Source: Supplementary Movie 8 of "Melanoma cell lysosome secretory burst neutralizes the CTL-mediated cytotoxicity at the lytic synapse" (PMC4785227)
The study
The authors put human CTL together with target cells in culture and film what happens on the target cell's side of the contact (the lytic synapse), asking how melanoma cells respond to CTL attack.

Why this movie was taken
To follow CTL granules and melanoma lysosome exposure in the same conjugate. The target is a cell of the human metastatic melanoma line D10, pulsed with the viral peptide that the CTL recognises. Green: Avidin-Alexa488 loaded into the CTL beforehand, labelling their lytic granules. Red: avidin-sulforhodamine (Av-SRho, 8 µg/ml) present in the medium; it binds serglycin proteoglycans exposed at the cell surface when vesicles fuse with it, and is used here to report exposure of late endosomes/lysosomes. Grey: apparently transmitted light. Single panel, live spinning-disk confocal microscopy at 37 °C. The printed clock runs from 00:00 to 27:20 (minutes:seconds). Scale bar 5 µm. The caption mentions one CTL; more than one green-containing cell may be in view.

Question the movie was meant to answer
Where and when do the green and red signals change around cell contact, if at all, and how do their timings compare?

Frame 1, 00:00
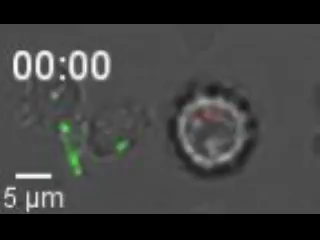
The CTL kill by contact: once their T-cell receptors recognise the viral peptide on the melanoma cell's MHC, they normally draw their lytic granules to the contact and release perforin and granzymes into the synaptic cleft. In other cells, calcium entering through perforin pores makes lysosomes fuse with the plasma membrane, a response linked to membrane repair. This experiment asks whether the melanoma cell exposes its own late endosomes/lysosomes, when and where it does so relative to granule arrival. Av-SRho in the medium should bind where lumenal serglycin reaches the surface.

At the start, the cells appear not to have engaged. The rounded cell without granule label, presumably the D10 target, is separated by a few micrometres from the nearer of two granule-loaded CTL. That CTL holds its granules in one compact cluster, as expected if they gather around the centrosome; the cluster already lies on the side broadly toward the target, but without contact this cannot be called polarisation. The other CTL has its granules strung out along a narrow extension, probably the trailing uropod of a crawling cell. The target already carries a faint Av-SRho patch within its outline, away from any visible CTL, probably from basal exposure or avidin uptake. Any attack-induced exposure must be judged against this baseline.

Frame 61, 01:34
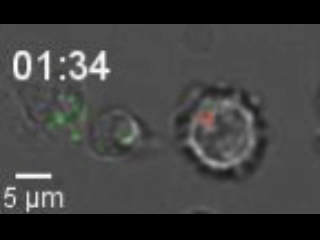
The nearer CTL probes the target and then withdraws: by about 01:02 it has sent a narrow process across the gap to, or very near, the target's edge, while its body stays a few micrometres back. By 01:16 the process breaks into beads, and by about 01:22 only a short taper remains. This is probably an actin-driven scanning protrusion that could let T-cell receptors sample peptide-MHC before a broad synapse forms. Its granules are not yet clearly committed. The compact cluster stretches along the cell's lower edge, fades, then reappears weakly toward the target-facing side; movement through the focal plane could explain much of this.

The target extends and remodels surface protrusions from about 00:46, mainly away from the process, so local killing is not needed to explain them. Its Av-SRho patch ends brighter, more compact and nearer the CTL-facing side, but it fluctuated earlier and lies inside the outline. Moving pre-labelled vesicles would suffice, so this is not yet evidence of new exposure.

The second CTL withdraws its granule-filled extension and disperses the granules through its body, as a remodelling crawling cell would.

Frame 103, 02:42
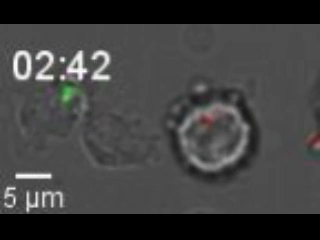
The nearer CTL gives up its probe, rounds up, and then starts a broad advance. Its pointed process is gone by about 01:50 and the body is nearly spherical; the target-facing edge ruffles from 02:06, and only after about 02:32 does the body flatten and elongate toward the D10 cell, stopping about 2 µm short of it at 02:42. Actin-driven spreading probably powers this, but no stable contact has formed. Its granules gather into a bright cluster on the target-facing side at about 01:42-01:50, before any synapse exists, and the label is lost from view by 02:06. So granules can face the target transiently without commitment; without a synapse, leaving the focal plane as the cell reshapes is likelier than secretion.

The second CTL gathers its scattered granules into one compact cluster near its edge closest to the first CTL, probably around its centrosome.

The target's Av-SRho patch stays internal, dimming and fragmenting slightly, which favours moving, pre-labelled vesicles over attack-induced exposure. The target still remodels its surface, with rounded protrusions now also on the CTL-facing side. A separate Av-SRho-positive object at the far field edge shows that label can occur without a visible CTL contact.

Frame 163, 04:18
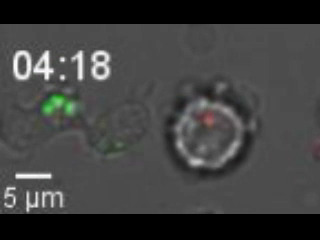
The nearer CTL has not turned its advance into a stable synapse. It keeps sending fine processes toward the D10 cell through about 03:46, then its front rounds up, leaving a clear gap of roughly 2 µm by 04:18. The broad advance noted at 02:42 was therefore transient, probably more actin-driven scanning without enough T-cell receptor signalling to hold the contact. Its granule label reappears weakly by 02:58 and, when visible, stays along the lower edge rather than the target-facing front. That supports the focal-plane explanation for its earlier loss, and shows no polarisation toward the target.

The second CTL extends its body away from the target while its granules remain behind as a bright, lobed cluster, as expected if they trail with the centrosome in a crawling cell.

The target's Av-SRho patch stays internal and only fluctuates, with no new surface label facing the CTL. A large, pale protrusion swells on its far side by 03:14 and is less distinct by 04:18, so its surface activity still does not require attack.

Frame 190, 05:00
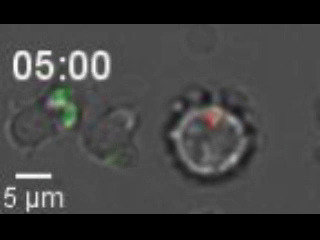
The nearer CTL is still scanning without committing. It pulls back slightly, and the gap to the D10 cell widens to about 4 µm. From about 04:46 it raises a new ruffled lobe at its upper, target-facing front, probably a fresh round of actin-driven protrusion. Its granules stay in the lower part of the body, to one side of that lobe, so the front is being rebuilt without granules being recruited to it.

The second CTL shortens its body, while its granule cluster rearranges into an arc along the end facing the nearer CTL. Granules carried at the rear of a crawling cell would do this; nothing suggests aim at the target.

In the target, the Av-SRho patch brightens and broadens by 04:54, and at 05:00 reaches the margin beneath a cap of changing surface protrusions, not the CTL-facing side. Without CTL contact, pre-labelled vesicles moving toward the cortex, or a focus shift, are likelier than attack-induced exposure, though some spontaneous exposure is possible.

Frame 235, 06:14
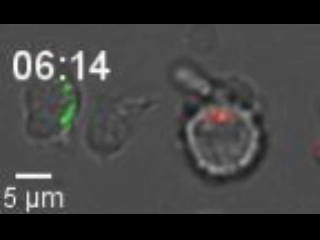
The D10 cell is concentrating its surface activity at one pole, without any CTL touching it. From about 05:26 pale lobes swell there. From 05:38 one grows into a finger that is about 5 µm long by 06:14 and swings outward, while the opposite margin stays smooth. Pressure-driven blebbing where the membrane is weakly held to the cortex, with actin perhaps stiffening the finger, would explain this. The Av-SRho patch stays beneath this pole, spreading by 06:14 into a band just inside the margin. Lysosomes or endocytosed label gathering there is likelier than fusion, since neither the finger nor the outer surface is clearly labelled.

The nearer CTL rounds up at 05:26, ruffles again, and by 06:14 extends a tapered process toward the target, stopping about 3 µm short. Its granule label becomes scattered and nearly vanishes, again without a synapse to explain secretion. The second CTL's granules stretch along its edge facing the nearer CTL. Av-SRho-positive objects at the far field edge brighten and fade independently of both CTL.

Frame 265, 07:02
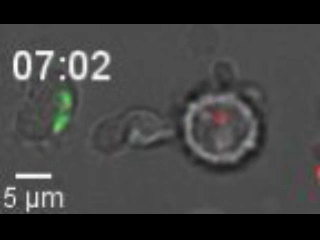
The nearer CTL has turned its probe into what looks like a first sustained attachment to the D10 cell. Its tapered process swings down and reaches the target's margin, or stops just short of it, by 06:36-06:46. It stays there through 07:02 while a rounded lobe of the cell body bulges forward behind it. Actin-driven protrusion, with cortical contraction pushing cytoplasm forward, would explain this. The contact is still only a narrow tip, not a broad synapse. A very faint tint at the base of the process at 07:02 could be granules entering the front, but is too weak to call polarisation.

The target shows no Av-SRho signal at this contact. Its existing patch shrinks, dims and draws inward from the margin, supporting mobile internal vesicles over earlier surface exposure. Its finger swings upright, then shortens by 06:46, leaving a small rounded bleb by 07:02; actomyosin probably retracts it, though tilting out of focus is possible.

The second CTL keeps its granules along the same edge, merely regrouping them.

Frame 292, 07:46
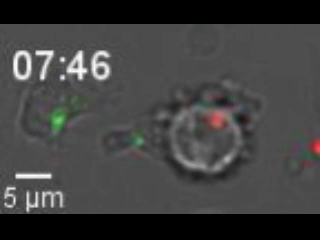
The nearer CTL turns its narrow attachment into the first broad contact with the D10 cell. A rounded lobe fills the tip by 07:08 and presses on the target by 07:14. By 07:24 it has spread into a thin fan along the target's margin, leaving a narrow cell body trailing behind. Actin-driven spreading after T-cell receptor recognition would explain this commitment.

Its granules follow: faint at 07:30, they form a compact cluster by 07:46 on the target-facing side of the narrow body, still about 4-5 µm from the target. Granules also faced the target briefly at about 01:42-01:50, but then without contact, so this is the first plausible polarisation toward a synapse, probably led by the centrosome, although return into focus may contribute. No delivery is visible.

The target shifts about 2 µm toward the CTL, perhaps pulled, and blebs increase around its upper pole and contact side. Its Av-SRho patch brightens near that pole but stays internal, with no clear signal at the contact, so granule approach precedes any detectable exposure there. The second CTL extends a thin front toward the pair and condenses its granules.

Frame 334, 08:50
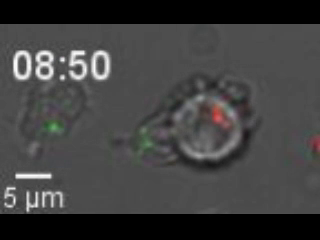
The nearer CTL is consolidating its contact into a broad synapse. Between 07:56 and 08:18 its trailing body empties forward into a wide, cone-shaped front against the D10 cell, leaving a thin tail like a uropod. By 08:50 this front spans the target's CTL-facing side, with its upper edge reaching toward the blebbing pole. Adhesion and actin spreading, with contraction at the rear, probably drive this.

The granules move forward with the body but stop at the back of the front, about 4 µm from the target, and by 08:50 look looser and dimmer. They have therefore stayed on the target-facing side for about a minute, which strengthens the case for polarisation, but they have not docked. Their dimming could be dispersal or focus, not secretion.

The target's contact-side margin flattens and becomes less distinct from 08:30, perhaps pressed by the CTL. Its Av-SRho patch stays internal and ends elongated along the opposite side, so contact has not yet brought detectable exposure. The patch is nonetheless about ten times stronger in total than in the first minute and a half, a rise that began before contact; uptake of avidin through ordinary vesicle cycling, or drift into focus, would explain it. The second CTL retracts its thin front by 08:18 and does not join.

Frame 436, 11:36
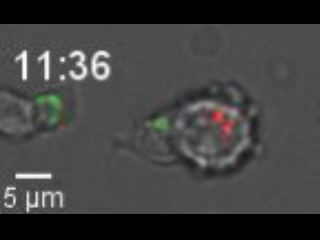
The nearer CTL is now bringing its granules up to the synapse. They string forward along its upper side at 09:18 and their front edge is within about 2 µm of the D10 cell by 09:48. After fading at 10:38-10:52 they reappear spread out and come closest at 11:02-11:14, with the front edge about 1 µm from the D10 margin, then condense into a bright compact cluster slightly farther back by 11:36. This firmly supports polarisation, probably with the centrosome drawn to the synapse and granules carried in along microtubules. The brief loss could be focus, and the return argues against wholesale secretion; release of a few granules would be missed.

The target shows no Av-SRho signal at the contact, nearly two minutes after granules first come close. Its patch spreads to the opposite margin around 10:06-10:38, then draws back into spots. Large pale blebs swell on the far side from 09:48 and are gone by 11:36, leaving a scalloped margin; perforin injury is possible, but blebbing began before contact.

The second CTL pushes a bulging front away from the pair, its granules trailing in an arc.

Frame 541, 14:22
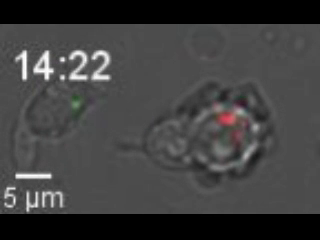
The nearer CTL holds its synapse and keeps its granules near it without closing the last gap. The cluster stays with its front edge about 2 µm from the D10 cell and its centre about 3 µm away, barely farther than at 11:36, dims briefly at 12:28, and is compact and bright again at 13:16-13:44. It then stretches thinly along the CTL's upper edge by about 13:58 and is out of view by 14:22, as the CTL body rounds up against the target with only a thin tail behind. Granules probably move with a centrosome that is still repositioning. Secretion could contribute to the loss, but the second CTL's granule label also fades without a target, so a focus change is at least as likely.

The target's surface becomes more active. Round blebs appear from 13:00, including beside the contact, and enlarge into broad lobes by 14:22. Perforin injury is possible, but earlier blebbing makes this uncertain. Av-SRho gathers into one brighter internal spot near the upper pole while its neighbour dims, with no clear signal at the contact.

The second CTL fills out toward the pair, leaving a narrow stalk behind, but stays detached.

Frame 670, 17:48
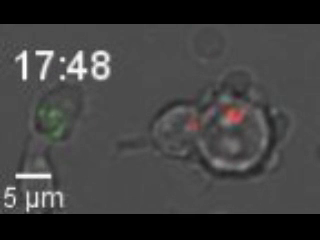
Av-SRho now marks the synapse for the first time, so serglycin-bearing vesicles have probably opened into the cleft. A faint band appears at about 15:30-15:34 along the target's own contact-side margin, or just inside it, condenses into a distinct spot at the upper part of the contact by 15:50, fades to a fraction of that at 17:02-17:26, then partly recovers by 17:48. The target's main internal patch stays separate, so this is not simply that patch drifting over. Exposure therefore appears about six minutes after granules first came close (09:48) and over four after their closest approach (11:02-11:14). Calcium-triggered fusion of melanoma lysosomes after perforin damage would fit, and the first position favours a target source. The spot later lies about 1 µm on the CTL side of the target's smooth margin, so serglycin from CTL degranulation, or label taken up by the CTL, is still possible.

Granule label returns weakly at 15:02-15:10, but at the CTL's upper rear edge, so some granules remain unspent and away from the contact; the secretion moment is missed.

A pale lobe swells beside the upper contact from about 15:10, just before the label appears there. The target then rounds up and mostly loses its large blebs, apart from lower lobes from 16:06 to about 17:16; dye entry is not reported, so death cannot be called. The second CTL moves its granules toward its stalk, away from the pair.

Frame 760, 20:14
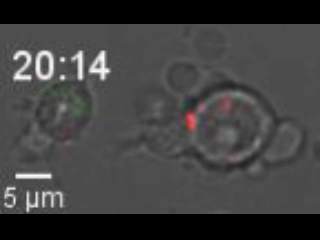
The synapse is accumulating exposed serglycin, and the Av-SRho signal now looks more like cleft material than an isolated CTL vesicle. At about 17:54 the spot abruptly becomes a brighter thin band along the D10 margin, roughly doubling within seconds, holds fairly steady from 18:18 to 19:30, then grows again to end at 20:14 bright and 2.5-3 µm long. The steps suggest bursts of vesicle fusion, though a focus shift could sharpen the band, and continued avidin binding to material already exposed could add to it. The earlier 1 µm offset toward the CTL now carries less weight, although CTL serglycin remains a possible source.

The target's internal patch holds until about 19:34, then falls to about a fifth by 20:14 as two faint spots, over the same half-minute in which the contact signal nearly doubles. Lysosomes could be supplying the synapse, but no vesicles are seen travelling there, and a focus change could produce both. The target also swells large blebs on its far side from about 17:58 and near the upper contact, consistent with perforin injury or weakened cortex, not proof of death.

The attacking CTL stays attached, becoming irregular, with no clear granule label to time secretion. The second CTL rounds up and briefly clusters its granules on the side facing the pair, without contact.

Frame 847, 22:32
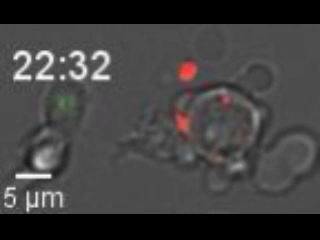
The synapse keeps its exposed serglycin, but the amount in view rises and falls. The Av-SRho spot brightens to a peak at about 21:16, weakens by about a third by 21:40-21:50 as faint tails spread along the D10 margin, and recovers to an uneven patch about 3 µm long by 22:32. Exposed material carried apart by moving membrane, or movement in and out of focus, fits this better than steady fusion: by 22:10 a thin lobe bulges around the contact and the label sits between it and the target's smoother inner margin. Whether that lobe belongs to the target or the CTL is unclear.

The internal label stays at only about a tenth of its level before 19:34, reduced to a small spot near the upper pole. Most of that pool has therefore left the imaged plane or lost its signal; delivery to the surface is possible, but a lasting focus change cannot be excluded. A separate Av-SRho object appears outside the pair by about 22:06 and shifts about 2 µm; with no visible route from the synapse, drifting material is likelier than release.

Blebbing escalates: a far-side lobe balloons into a bilobed swelling about 11-12 µm long, suggesting failing cortex, but not proving lysis. The attacking CTL stays attached, ragged and without clear granule label. The second CTL condenses its granules, still detached.

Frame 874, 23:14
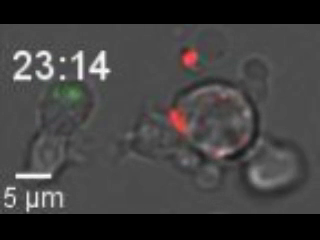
The synapse gains exposed serglycin while the D10 surface is rebuilt around it. The Av-SRho patch consolidates into an oblique band about 4 µm long, with roughly half as much signal again as at 22:32, and the thin lobe around the contact merges into a smooth, rounded D10 outline by 23:14. The lobe therefore probably belonged to the target, and the label now sits directly between that margin and the CTL. This strengthens a cleft or target-surface location, but not the origin of the serglycin; further fusion or a better focus could give the gain.

The internal spot near the upper pole fades into faint specks, while weak label appears along the lower and far margin from about 22:46. This may be the start of exposure away from the synapse, or vesicles dispersed to the cortex; no transfer to the synapse is visible. The bilobed far-side bleb draws into one rounded lobe, so its membrane still reshapes rather than simply ballooning outward. The separate Av-SRho object appears as two bodies by 23:02, then shifts again, supporting drifting material.

The attacking CTL stays attached without clear granule label. The second CTL gathers granules opposite its stalk, where fine processes appear, still detached.

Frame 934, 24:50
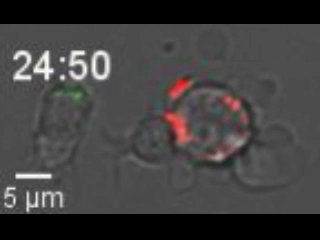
The synapse gains more exposed serglycin: its Av-SRho band lengthens from about 4 to 5.5 µm along the D10 margin by about 23:50, with some 60% more signal, then levels off through 24:50. The separate Av-SRho object is still a few micrometres outside the band during that rise, so it cannot account for it. Further vesicle fusion, probably of melanoma lysosomes, would fit, as would continued avidin binding or focus. The object then approaches and by 24:50 lies elongated against the upper margin; it should not be counted as a new fusion site.

The label is no longer confined to the synapse. From about 23:26 Av-SRho lines the far and lower margins, and a bright spot forms near the upper far margin from 24:00, within about 1 µm of the cell edge. Lysosome exposure spreading over an injured cell, or vesicles collecting beneath the membrane, could explain this; a focus change probably contributes.

The far-side bleb changes from a dense, sharply edged lobe to a broad, pale, thin-rimmed swelling. Water entry and diluted contents, perhaps through a damaged membrane, could explain this; focus might too, so lysis is unproven.

The attacking CTL becomes smoother and rounder while staying attached, without visible granule label. The second CTL draws its stalk into a longer body, granules still capped at the opposite end.

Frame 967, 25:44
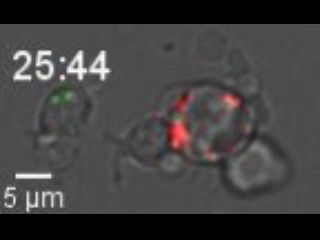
The synapse keeps its exposed serglycin, but the Av-SRho band's apparent growth comes mainly from outside material joining it. The separate object swings down along the D10 margin and nearly meets the synaptic band by 25:18, forming a strip about 7-8 µm long. Its upper part then thins and separates again by 25:44, while the contact patch stays bright and becomes broader and more compact. From 25:10 a thin membrane rim surrounds the object, so a target bleb may have trapped it, or it may be stuck to the surface; neither requires new fusion. A faint granule-like tint between the two at 25:44 is too weak to call granule delivery.

The target's spot near the upper far pole persists and now lies at its margin, with weaker label still along the far and lower edges, so surface or cortical label remains widespread rather than synaptic only. Its far-side swelling splits into two lobes at 25:10, then becomes one dense, sharply edged lobe, so dilution by water entry, suggested at 24:50, now looks less likely than reshaping or focus.

The attacking CTL stays attached. The second CTL shortens and rounds up, its granules still opposite the stalk.

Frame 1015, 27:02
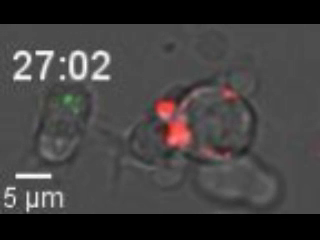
The synapse gains Av-SRho again, and so does the separate object beside it. The contact patch thickens into a compact body 3-4 µm across, with about half as much signal again as at 25:44, most of it added by about 26:50. Further exposure or continued avidin binding would fit, but material left by the object, or a focus shift, could also contribute, since the object changes at the same time. It rolls off the D10 margin from about 26:16, brightens by 26:48, and by 27:02 sits on the CTL's upper shoulder, almost touching the patch. It loses its dark transmitted-light appearance as it brightens, so coming into focus probably contributes. Its place outside the D10's smooth outline makes trapping in a target bleb, suggested at 25:44, less likely than sticking to the cells' surfaces.

The D10 cell becomes rounder, with Av-SRho still along its lower margin and at the upper far margin, where it is weakening; limited surface exposure or vesicles just beneath the membrane could explain both. Its far-side bleb turns pale and elongates along the lower margin, compatible with membrane injury but not proof of lysis.

The attacking CTL stays attached without clear granule label. The second CTL's stalk end swells into a rounded lobe, then joins an elongated body, its granules still opposite.

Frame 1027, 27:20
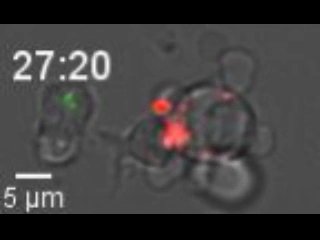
The D10 cell is still blebbing at several sites while its main body stays round and the CTL stays attached. Within 18 seconds the lower bleb shortens from about 12 to 9 µm into a rounded, denser lobe, the upper far bleb swells outward, and a new 3 µm bleb appears on the far flank by 27:14. Cytoplasm pushed through a weakened cortex would explain this. Perforin injury probably contributes, but lysis remains unproven.

The synapse keeps its exposed serglycin: the Av-SRho patch stays bright, only becoming more lobed, so no new fusion is needed. The separate object shrinks to a compact body and pulls clear of it, supporting loose attachment. The upper far spot thins, perhaps through focus.

The attacking CTL shows no clear granules, and the second stays detached. The movie thus ends with synaptic exposure following the first close granule approach by about six minutes; when granules were secreted, and which cell supplied the serglycin, remain unresolved.

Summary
CTL kill by contact: T-cell receptor recognition normally builds a synapse, brings lytic granules to it and releases perforin and granzymes. Here one CTL first scans the D10 cell with transient processes (about 01:02-06:14), attaches by a narrow tip by 07:02 and spreads into a broad contact from 07:24. Its granules face the target by 07:46, come within about 2 µm at 09:48 and are closest, about 1 µm from the D10 margin, at 11:02-11:14. They stay within 2-3 µm until about 13:44 and are lost from view by 14:22. Av-SRho first marks the contact at about 15:34, forms a distinct spot by 15:50, strengthens in steps (17:54, about 20:00, 22:50-23:50) and persists to 27:20, as expected if serglycin-bearing vesicles have opened into the cleft. From about 22:46 weaker label also lines the D10 cell's far and lower margins. The D10 cell blebs before contact, but large far-side blebs dominate after about 20:00, probably reflecting perforin injury and a weakened cortex. Its main body stays round, so lysis is unproven. A second granule-loaded CTL never joins.

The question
The movie answers this partly. Granule label changes first: it polarises toward the contact by 07:46 and is closest at 11:02-11:14. Av-SRho appears at the same contact at 15:34, about six minutes after the first close approach and over four after the closest. The D10 cell's earlier Av-SRho lies inside its outline and is baseline, but it rises about tenfold in the first nine minutes, starting before contact, probably through ordinary vesicle cycling and focus. The order is clear and fits melanoma lysosome exposure following CTL attack: the first faint label lies on the target's side of the contact, and in the paper's movie of unpulsed D10 cells CTL contact brings only scattered specks. Granule secretion itself is not seen, because the label leaves view by 14:22 and returns only briefly at the CTL's rear (15:02). CTL serglycin could also contribute. A mobile outside object inflates the total signal at 25:18-27:02, but the contact patch had already grown strongly before it arrived.

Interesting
Minutes pass between granule approach and exposure, although lysosomal repair is described as starting within seconds of perforation (PMC9110820), and in a companion movie of the paper with labelled granules exposure follows their arrival within about two minutes. The granules here may have waited near the synapse, with effective secretion only shortly before 15:34. I am moderately sure of the delay, less of its meaning, since release of a few granules or exposure out of focus would be missed. Volumetric imaging of a pH-sensitive granule reporter with target calcium would test it.

The internal Av-SRho falls to about a fifth between 19:34 and 20:14 while the contact signal nearly doubles. Melanoma lysosomes may have moved to the synapse and fused there, but no vesicles are seen travelling and a focus shift could produce both. Confidence is low; volumetric imaging of LAMP1 with Av-SRho would separate them.

Exposure starts at the synapse and spreads to the rest of the D10 margin only about seven minutes later (22:46-24:50), while the largest blebs swell on the far side. Repair may begin locally and become general as injury spreads, or dying cells may simply bring vesicles to their edge. The late rim label is clear, its cause a guess. Calcium and propidium iodide imaging, with perforin-deficient CTL and blocked lysosome fusion, would separate these.

